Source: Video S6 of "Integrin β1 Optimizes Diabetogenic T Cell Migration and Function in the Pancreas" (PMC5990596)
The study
The authors use intra-vital 2-photon microscopy in a mouse model of autoimmune diabetes to study how effector T cells move through the pancreas. Naive HA-specific CD8+ (Clone 4-GFP) and CD4+ (HNT-CFP) T cells are transferred into sub-lethally irradiated InsHA-mCherry mice, whose beta cells express HA, and the surgically exteriorised pancreas is imaged in the anaesthetised mouse.

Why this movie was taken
It tests whether matrix-binding integrins are involved in T cell movement. Left panel: control reverse DGR peptide; right panel: RGD peptide, which carries a motif these integrins recognise and is used to block them broadly (500 μg/mouse, i.v.). Day 8 after transfer; recorded 10-50 min after injection. Green: GFP (CD8+ T cells); blue: CFP (CD4+ T cells). Each image is 610 x 610 μm, a 160 μm Z-projection. Total elapsed time 23 min, played at 4 frames/s; the movie opens with title cards naming the panels, and a clock is printed at lower left of the right panel (23.0 at the end, taken to be minutes).

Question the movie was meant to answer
How do T cells in the pancreas move after RGD peptide compared with control peptide?

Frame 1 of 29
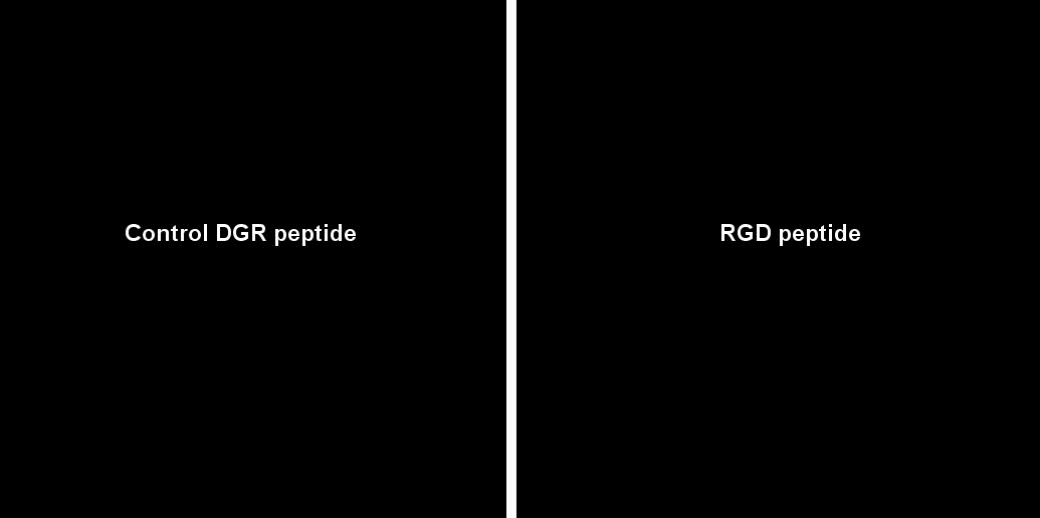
The system is an autoimmune attack on the islets: by day 8, HA-specific CD8+ (GFP) and CD4+ (CFP) T cells, transferred as naive cells, should have become effectors and entered a pancreas whose beta cells display HA. A T cell there crawls by pushing actin protrusions forward and contracting its rear with myosin, pausing when it meets antigen on a beta cell or antigen-presenting cell. What is uncertain is how it gains traction. It could grip matrix through integrins; in inflamed skin, effector CD4+ T cells were reported to need αv integrins to move along fibres. Or it could squeeze through the tissue with little adhesion, as leukocytes can in confined three-dimensional spaces.

RGD peptide should occupy integrins such as αvβ3 and α5β1, which bind fibronectin or vitronectin, while the reversed DGR sequence should not. If these grips matter, RGD-treated cells should slow, round up or lose direction. RGD would largely miss LFA-1 and most collagen-binding integrins, so normal crawling would not exclude those.

This frame carries only the title cards, control DGR beside RGD, so no T cells are visible yet and their state cannot be judged. Recording falls 10–50 min after injection, so any effect may already be established when the cells appear.

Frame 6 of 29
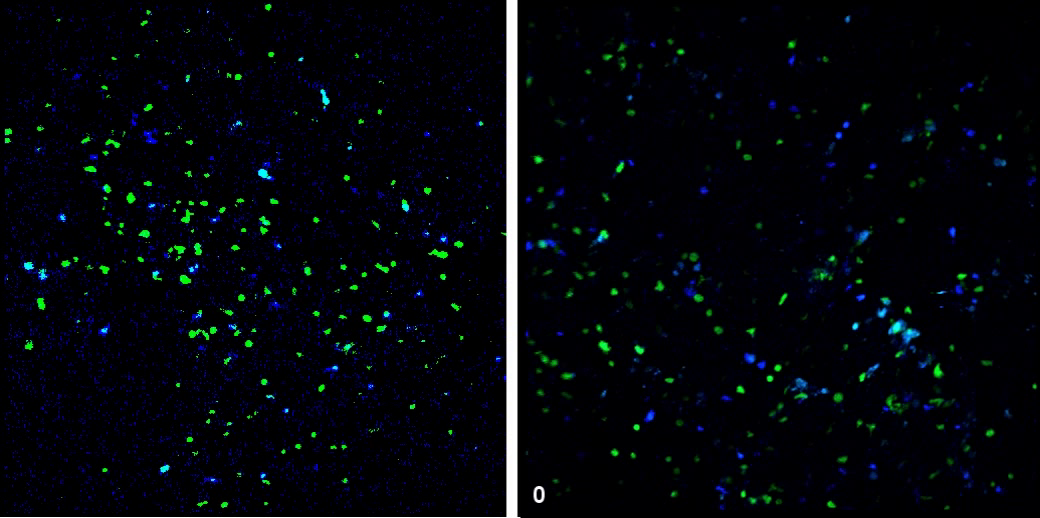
By day 8 the effector T cells have infiltrated the pancreas widely in both animals: well over a hundred GFP+ CD8+ cells lie scattered, with looser groupings, through each volume, alongside CFP+ CD4+ cells that are more evident in the RGD-treated tissue. Clock 0 is already at least 10 minutes after injection, so it is not a pre-treatment baseline. Recruiting many CD4+ cells in so short a time is unlikely, so the difference in CD4+ number probably reflects the mouse, the region or detection. The groupings could be islet borders or vessels, but beta cells are not displayed, so that is a guess.

RGD-treated cells have not uniformly rounded up. Several CD8+ and CD4+ cells are elongated among compact ones, as in control, which hints that they can still polarise. The control signal is harsher and blockier, so fine shape comparison is unsafe. Larger bodies carrying both signals may be autofluorescent phagocytes, or CD4+ and CD8+ cells overlapping in the deep projection. Movement cannot yet be judged from this single time point.

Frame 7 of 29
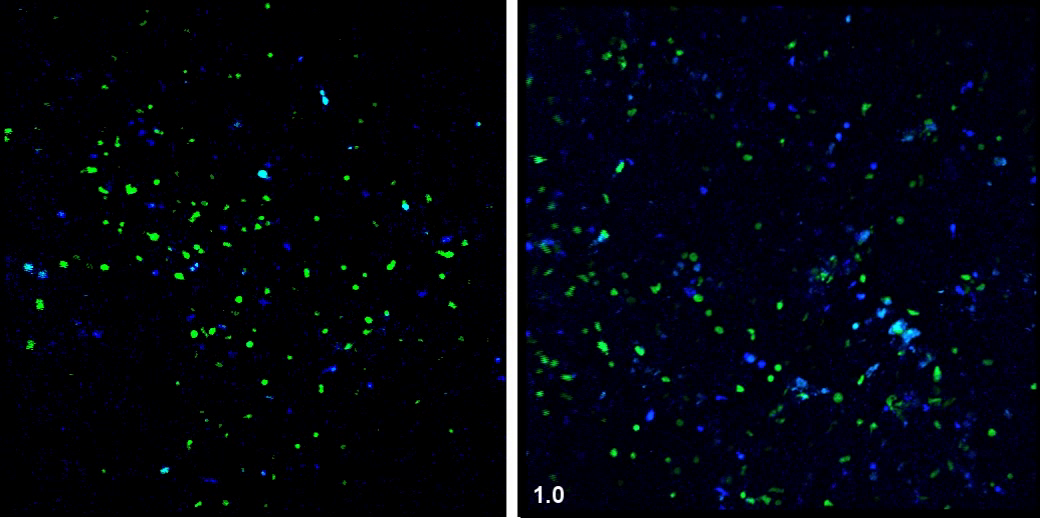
In both animals the CD8+ T cells are a mixture of crawling and stalled cells, and over this first minute most hold their positions. In control tissue, a few GFP+ cells move by up to roughly 10 μm, in different directions. One shifts away from a small trailing extension, perhaps a uropod pulled in by rear contraction. Neighbours stay fixed, so these moves are probably true crawling rather than tissue drift. Stalled cells may be held by antigen contact or simply be between bursts.

RGD-treated tissue also has mostly stationary CD8+ and CD4+ cells, and one elongated CD8+ cell becomes more compact with a slight shift. One minute is too short to assign this to integrin blockade, and combed outlines of some cells in both panels suggest motion during scanning, which makes shape less reliable.

The larger dual-signal bodies barely move in either animal, which favours sessile autofluorescent cells, such as macrophages, over chance overlap of crawling T cells.

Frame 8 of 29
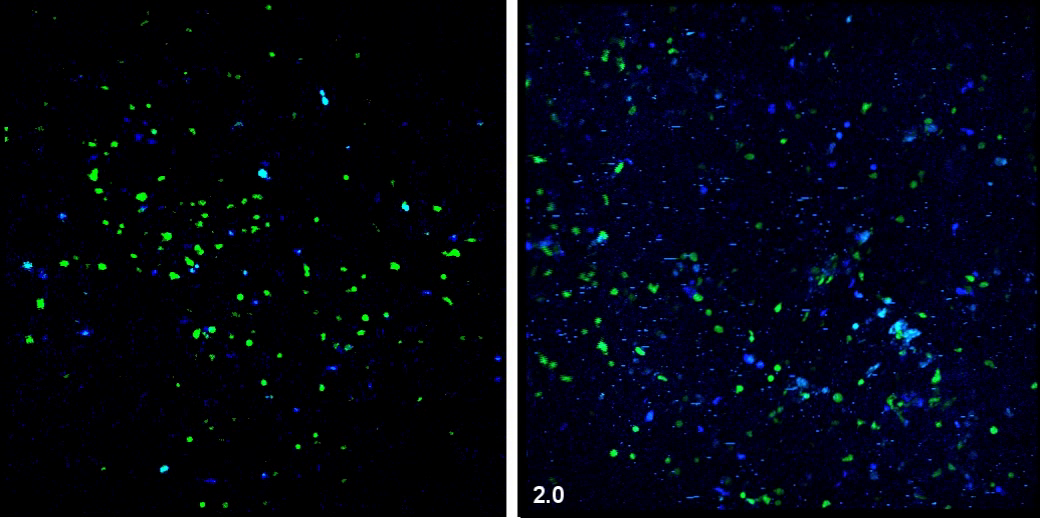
T cells in both animals keep making short, uncoordinated moves over this minute, and the control cells appear to travel further. In the control's dense group, several GFP+ CD8+ cells seem to shift by about 10–15 μm while the dual-signal bodies stay put, so this is crawling rather than drift, although identities are less certain where cells crowd together.

RGD-treated cells mostly hold position and instead change shape. One CD8+ cell keeps a slender extension as its body shifts slightly, another stretches, and a CD4+ cell moves roughly 6 μm and reorients. Their actin cortex therefore still looks active. Protrusion with little travel is what weakened matrix grip could produce, but antigen contact or a normal pause could look the same, and one interval cannot separate them.

The many short CFP-channel dashes in the RGD tissue are scan-line noise, not an influx of CD4+ cells.

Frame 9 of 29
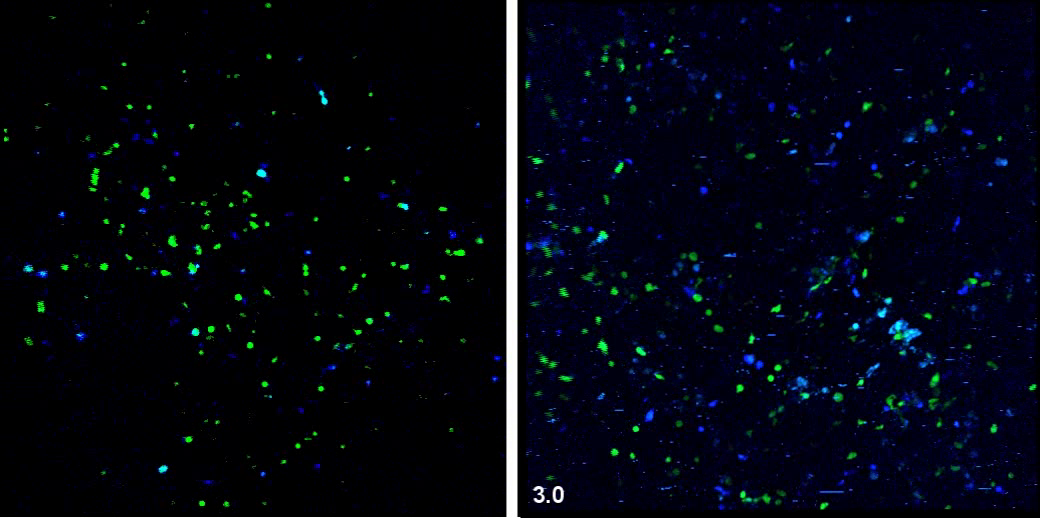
After RGD peptide some T cells still translocate, so the block has not paralysed them, although most still hold position. In a loose cluster of CD8+ and CD4+ cells, one elongated CD8+ cell extends along its long axis and shifts by roughly 10 μm. Nearby, a CD4+ cell moves about 7 μm and a few others 3–5 μm, in different directions. Several cells elsewhere change outline almost in place.

The stationary CD8+ cells are mostly the rounded ones, while those that shift tend to be elongated. That fits a split between polarised cells with active actomyosin and unpolarised cells that are resting or held by antigen, with antigen contact still a guess. Continued crawling would fit low-adhesion squeezing, RGD-insensitive integrins such as LFA-1, or incomplete blockade.

The control still has about twice the share of displaced cells: roughly 30% of its CD8+ cells shift more than 4 μm in this minute, against about 15% after RGD. In its dense group some move around 10 μm or more, though crowding makes individual identities uncertain. The difference seen last time therefore persists, as one of degree.

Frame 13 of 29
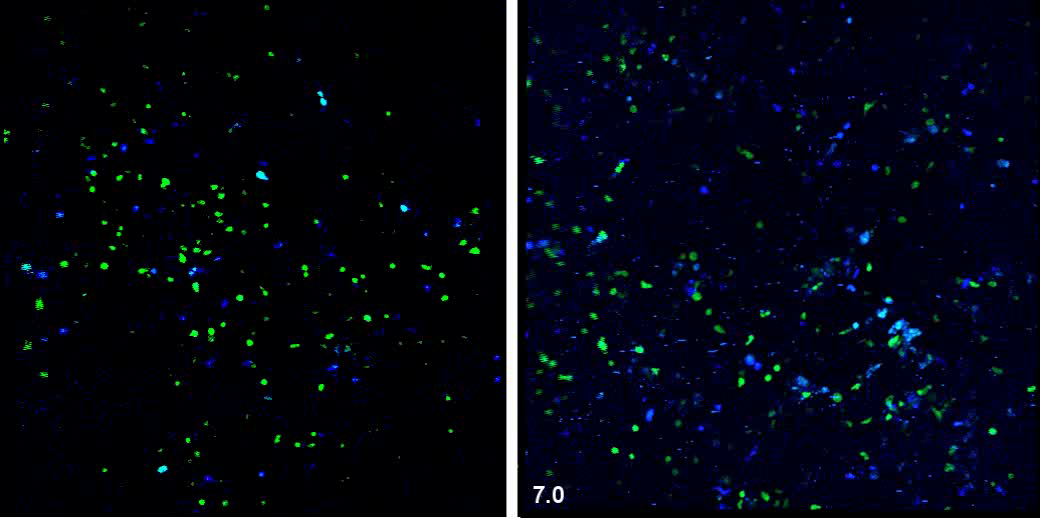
Over these four minutes the control CD8+ T cells show sustained crawling, with several keeping a direction across successive minutes. In the dense group, several GFP+ cells travel about 23–40 μm on diverging paths, one moving clear of a dual-signal body, and the fastest advances about 50 μm in steady steps. That is roughly 6–13 μm/min, implying repeated protrusion and rear retraction. Small CD8+ cells outside the dense group also crawl. A CFP+ CD4+ cell crosses a stationary rounded CD8+ cell and continues, without visibly engaging it; depth overlap could explain the crossing.

After RGD, about 70% of CD8+ cells end within 4 μm of where they began, and the top tenth move at about 3 μm/min or more, against 7 in control. A minority still travel: one large, bright CD8+ cell crawls about 20 μm to reach a small group of CFP+ cells near the dual-signal cluster, and two smaller ones cover about 15–20 μm. Fewer and slower crawlers fit reduced traction, but different antigen contact or tissue region remains possible with one animal each.

One control dual-signal body loses its CFP signal within a minute, so at least that one was probably transient overlap, not autofluorescence.

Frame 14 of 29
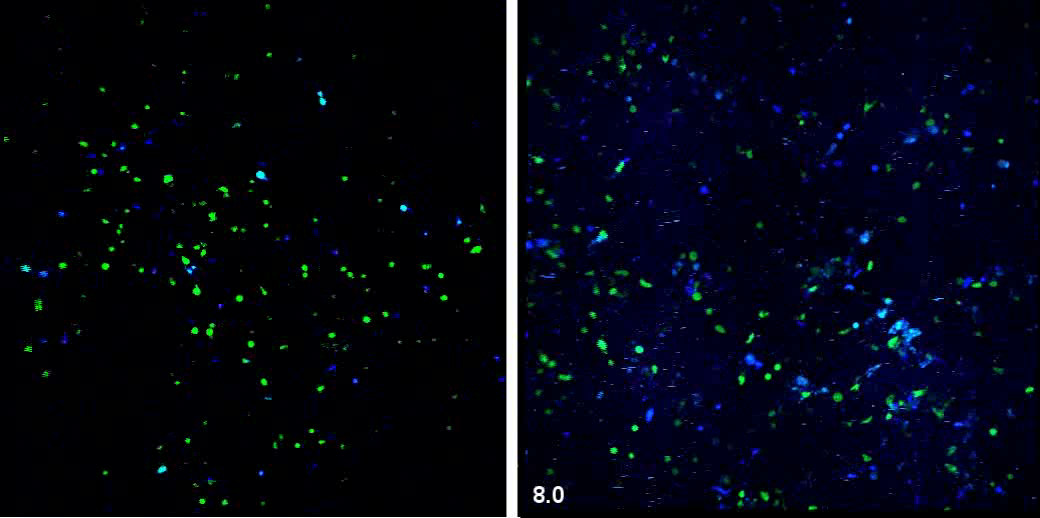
The motility contrast continues, but it is concentrated in one part of the control tissue. In the dense control group, several GFP+ CD8+ cells appear to shift by about 6–10 μm in this minute, close to the speeds estimated earlier. Many scattered, rounded CD8+ cells outside that group stay within 2–3 μm. Local conditions, such as antigen contact, matrix or vessels, therefore probably influence crawling as well as treatment.

After RGD, most CD8+ and CD4+ cells in the central tissue move less than about 4 μm, though one small CD8+ cell appears to move roughly 8 μm. Others remodel almost in place: one elongated CD8+ cell bends into a hooked shape, and another lengthens slightly. Protrusion without much travel still fits poor coupling of actin flow to matrix, but tethering to antigen-bearing cells would look similar. The brief CFP streaks that change most here are scan noise, not CD4+ movement.

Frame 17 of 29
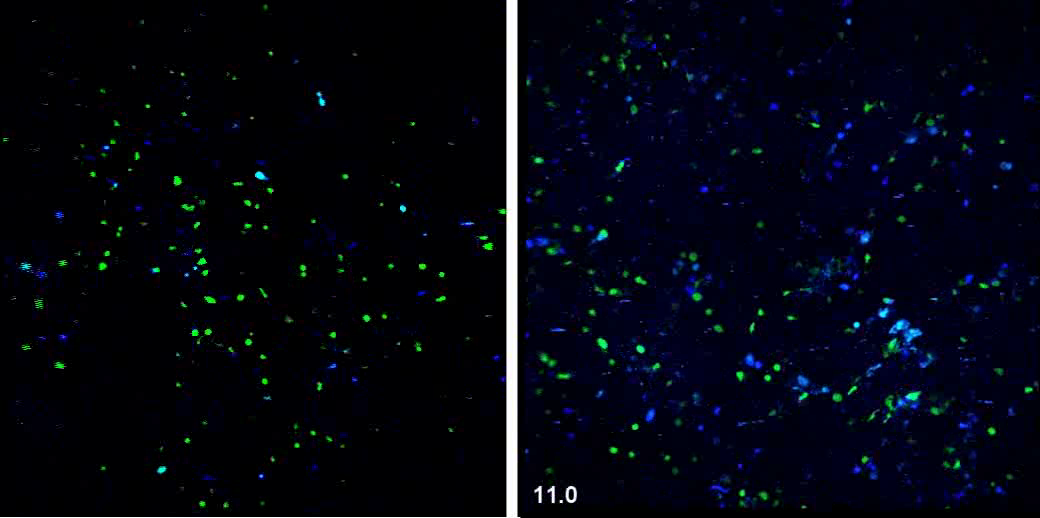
RGD-treated tissue still contains a minority of T cells crawling slowly but persistently, so matrix-integrin blockade, if effective, has not removed directional movement. Over these three minutes an elongated CD8+ cell advances about 13 μm, and a few others cover roughly 10–19 μm in different directions (about 3–6 μm/min). The hooked cell becomes compact with only about 5 μm of travel, and neighbouring rounded CD8+ cells stay fixed, so drift is not the cause. These polarised cells do convert actomyosin force into movement, perhaps through remaining integrin grip or squeezing. The large CD8+ cell that crawled up to the CFP+ cells has now stopped and lies over one of them, which could be contact or overlap in depth.

Control T cells travel further. Several CD8+ cells cover about 20–28 μm (7–9 μm/min), some in the dense group and some outside it, and the largest one keeps advancing as it has since the start. A CFP+ CD4+ cell runs about 23 μm, which no CD4+ cell that I can follow after RGD approaches. Many scattered rounded cells stay put. The contrast is therefore one of degree, in how many cells are motile and how fast, and still rests on one region per mouse.

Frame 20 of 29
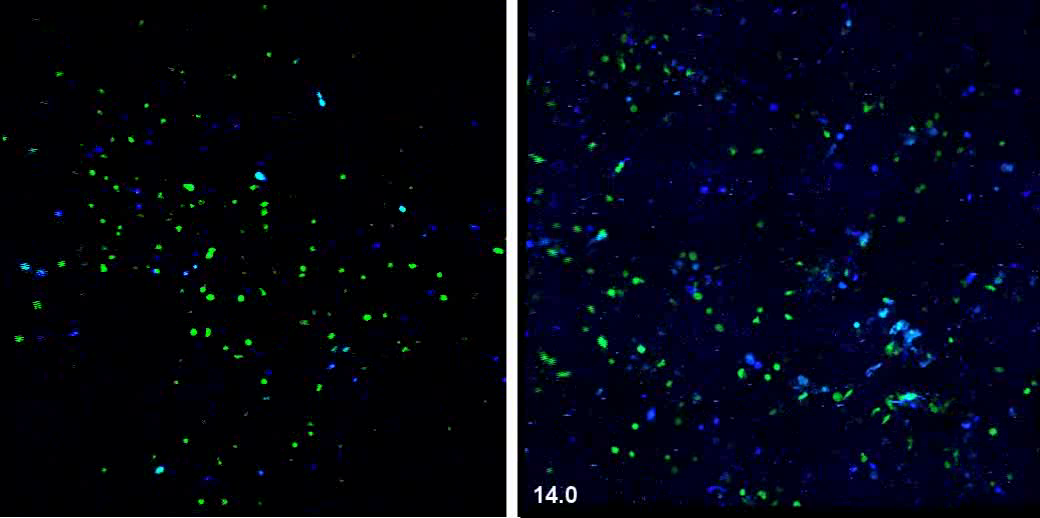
Control CD8+ T cells still crawl faster and more often than RGD-treated ones. In three minutes several of those I can follow cover about 20–30 μm (7–10 μm/min), in the dense group and beyond it, and a CD4+ cell continues its run by about 25 μm. In RGD-treated tissue the clearest crawler, one small CD8+ cell, advances about 15 μm in even, same-direction steps (about 5 μm/min), having already moved in that direction before. A few others cover about 6–10 μm, including an elongated one that ends against a rounded CD8+ cell.

Most rounded CD8+ cells stay put in both animals, so polarity or local tethering probably decides who moves, and RGD appears to lower both the number of movers and their speed. The crawlers that remain may use RGD-insensitive adhesion or squeezing, or reflect incomplete blockade.

The large RGD-treated CD8+ cell stays over the CFP+ body, and the pair now reads as one dual-signal body. Its arrest just after reaching that body suggests engagement with a CD4+ cell or a phagocyte, but overlap in depth is not excluded.

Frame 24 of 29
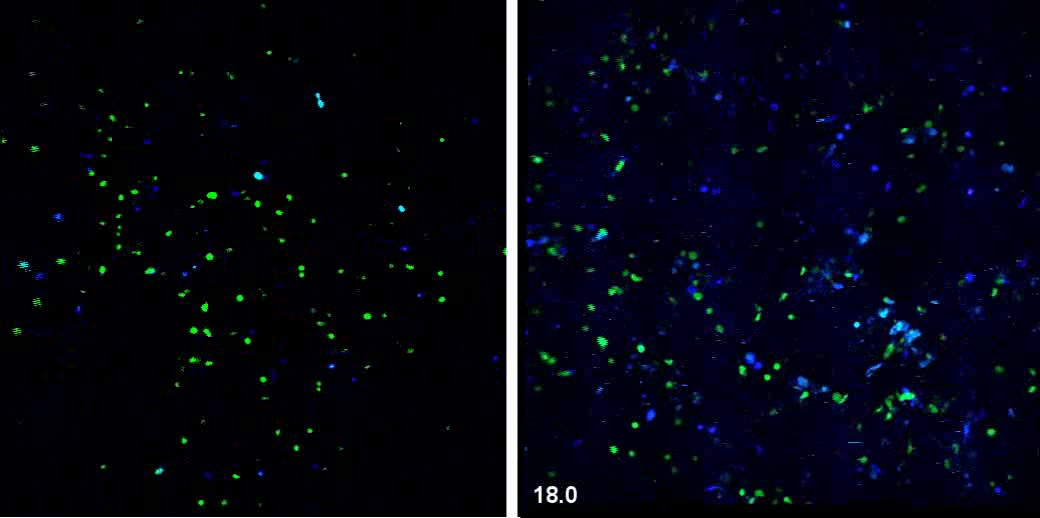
Control T cells again include faster crawlers than any I can follow after RGD. In the dense control group, the large GFP+ CD8+ cell advances about 30 μm in four minutes (7 μm/min), moving in the same general direction each minute, and a CFP+ CD4+ cell covers about 35 μm, so both subsets crawl here. Many scattered CD8+ cells and the dual-signal bodies stay put. That implies stable front–rear polarity with repeated grip or squeezing.

After RGD, the polarised CD8+ cells around the dual-signal cluster mostly creep only 5–9 μm over the whole interval. One lengthens as it creeps; others shift by small steps in different directions. A CD4+ cell moves about 5 μm and stretches. Rounded neighbours remain fixed. Actomyosin is evidently still working, but little of it becomes travel.

This supports the reduced-traction reading: the fastest tenth of control CD8+ cells net about 5 μm/min or more over these four minutes, against less than 2 after RGD. However, the treated cells described here lie near possible antigen-presenting cells, so local tethering could also slow them, and one region per mouse cannot separate treatment from place.

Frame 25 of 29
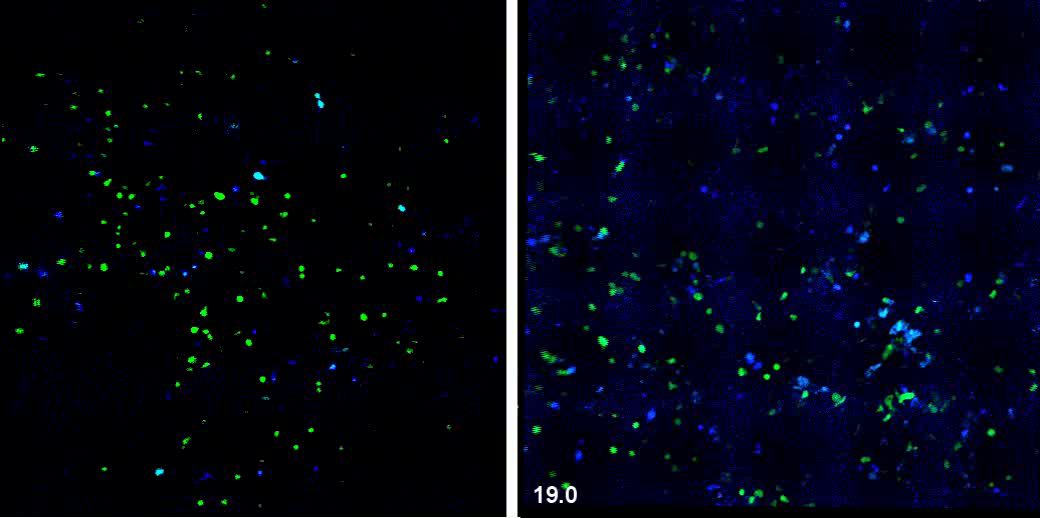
The CD8+ cells after RGD remain mostly arrested over this minute. In the part of the treated tissue outside the dual-signal cluster, rounded CD8+ cells and a neighbouring CD4+ pair hold within 1–2 μm, and two small CD8+ cells shift only about 3–4 μm, one changing from round to irregular. Low displacement is therefore not confined to cells beside those possible antigen-presenting cells, which slightly weakens local tethering there as the whole explanation, although beta-cell antigen cannot be seen.

In control tissue, the large GFP+ cell probably continues its run, advancing about 8–9 μm in the dense group, while nearby dual-signal bodies and many rounded CD8+ cells stay put. Such persistence suggests a stable actin-rich front and contracting rear.

Along one edge of the RGD-treated tissue, CD8+ and CD4+ cells brighten or appear abruptly with combed outlines. Tissue motion bringing them into the imaged volume is likelier than new arrivals, so I do not count them as crawling.

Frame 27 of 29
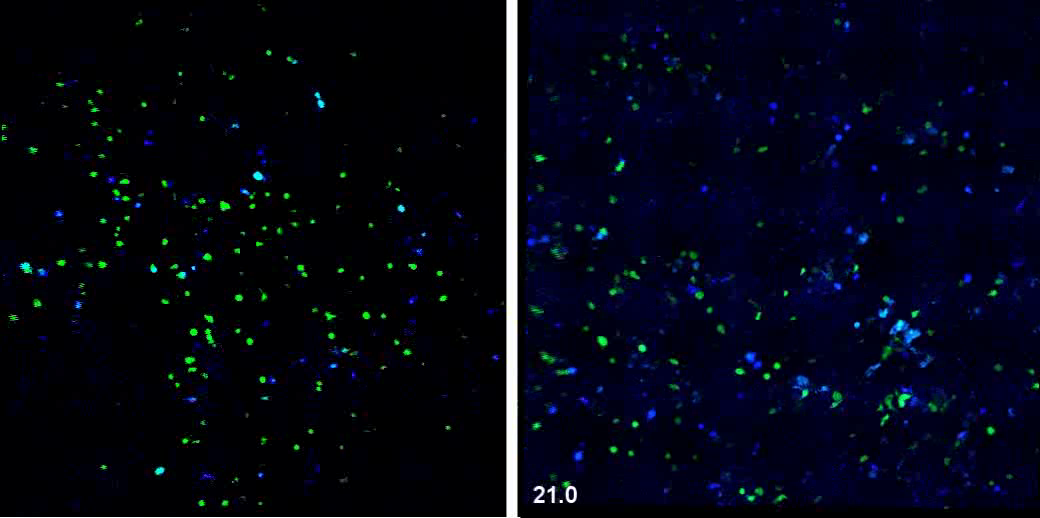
After RGD the T cells stay mostly arrested for two more minutes. In the treated tissue away from the dual-signal cluster, nearly every CD8+ and CD4+ cell I can follow ends within about 4 μm of its start, elongated cells included. One polarised CD8+ cell narrows almost in place. The cells that became visible together along the edge keep their positions, which supports tissue motion rather than migration there.

In control tissue, the large GFP+ cell continues its run, covering roughly 14 μm in the same general direction (about 7 μm/min), and several smaller CD8+ cells inside and outside the dense group move about as far or further. Dual-signal bodies and many scattered CD8+ cells stay put. About a quarter of control CD8+ cells shift more than 4 μm, against about a tenth after RGD, so the contrast is not carried by a single cell, and it is what reduced matrix traction would predict.

More CD4+ and CD8+ cells become detectable across the control volume in the last minute. Such a widespread, simultaneous gain is probably a depth or detection change, not recruitment, and some new dual signals may be CD4+ and CD8+ cells overlapping in projection.

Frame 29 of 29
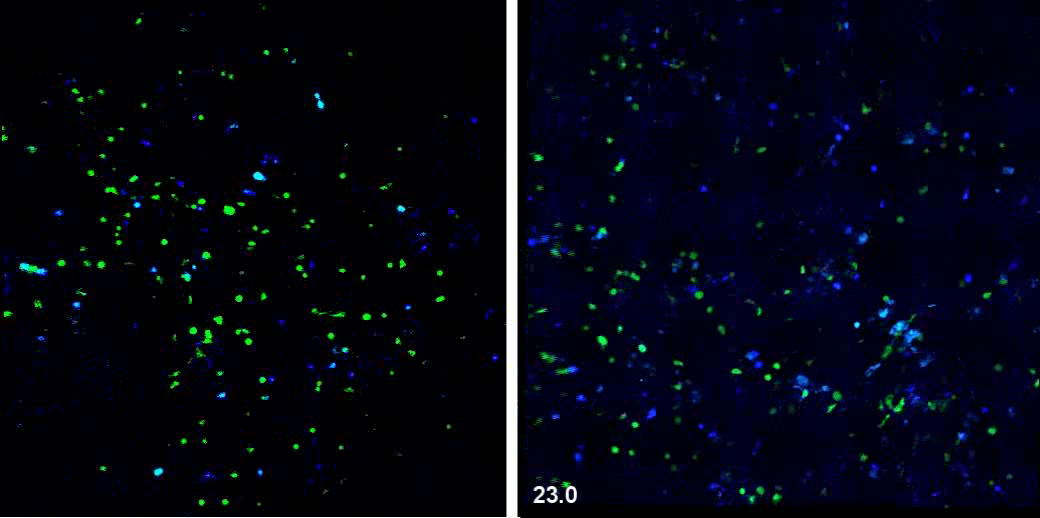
The contrast in crawling holds to the end: polarised control CD8+ T cells still relocate, while most RGD-treated cells stay within about 4 μm. About a quarter of control CD8+ cells move further than that in these two minutes, against about an eighth after RGD. In the dense control group, one GFP+ cell probably covers about 20 μm and another about 10 μm, beside fixed rounded cells. The large control cell slows to roughly 7–9 μm in total, late in a run that has lasted almost the whole recording and carried it about 120 μm; such persistence implies a stable front and rear. One dual-signal body also resolves into a CFP+ CD4+ cell and a CD8+ cell about 13 μm apart, so the two had overlapped in depth or briefly touched.

After RGD, the large CD8+ cell that had stayed against the CFP+ body lengthens and moves off by about 9 μm, so its arrest there was reversible. Cells elsewhere are nearly static.

Overall, the movie favours RGD-binding matrix integrins supplying traction to some effector T cells. Slow, directional RGD-treated crawlers suggest residual grip or integrin-independent squeezing. With one region per mouse and antigen unseen, tethering and regional differences remain open.

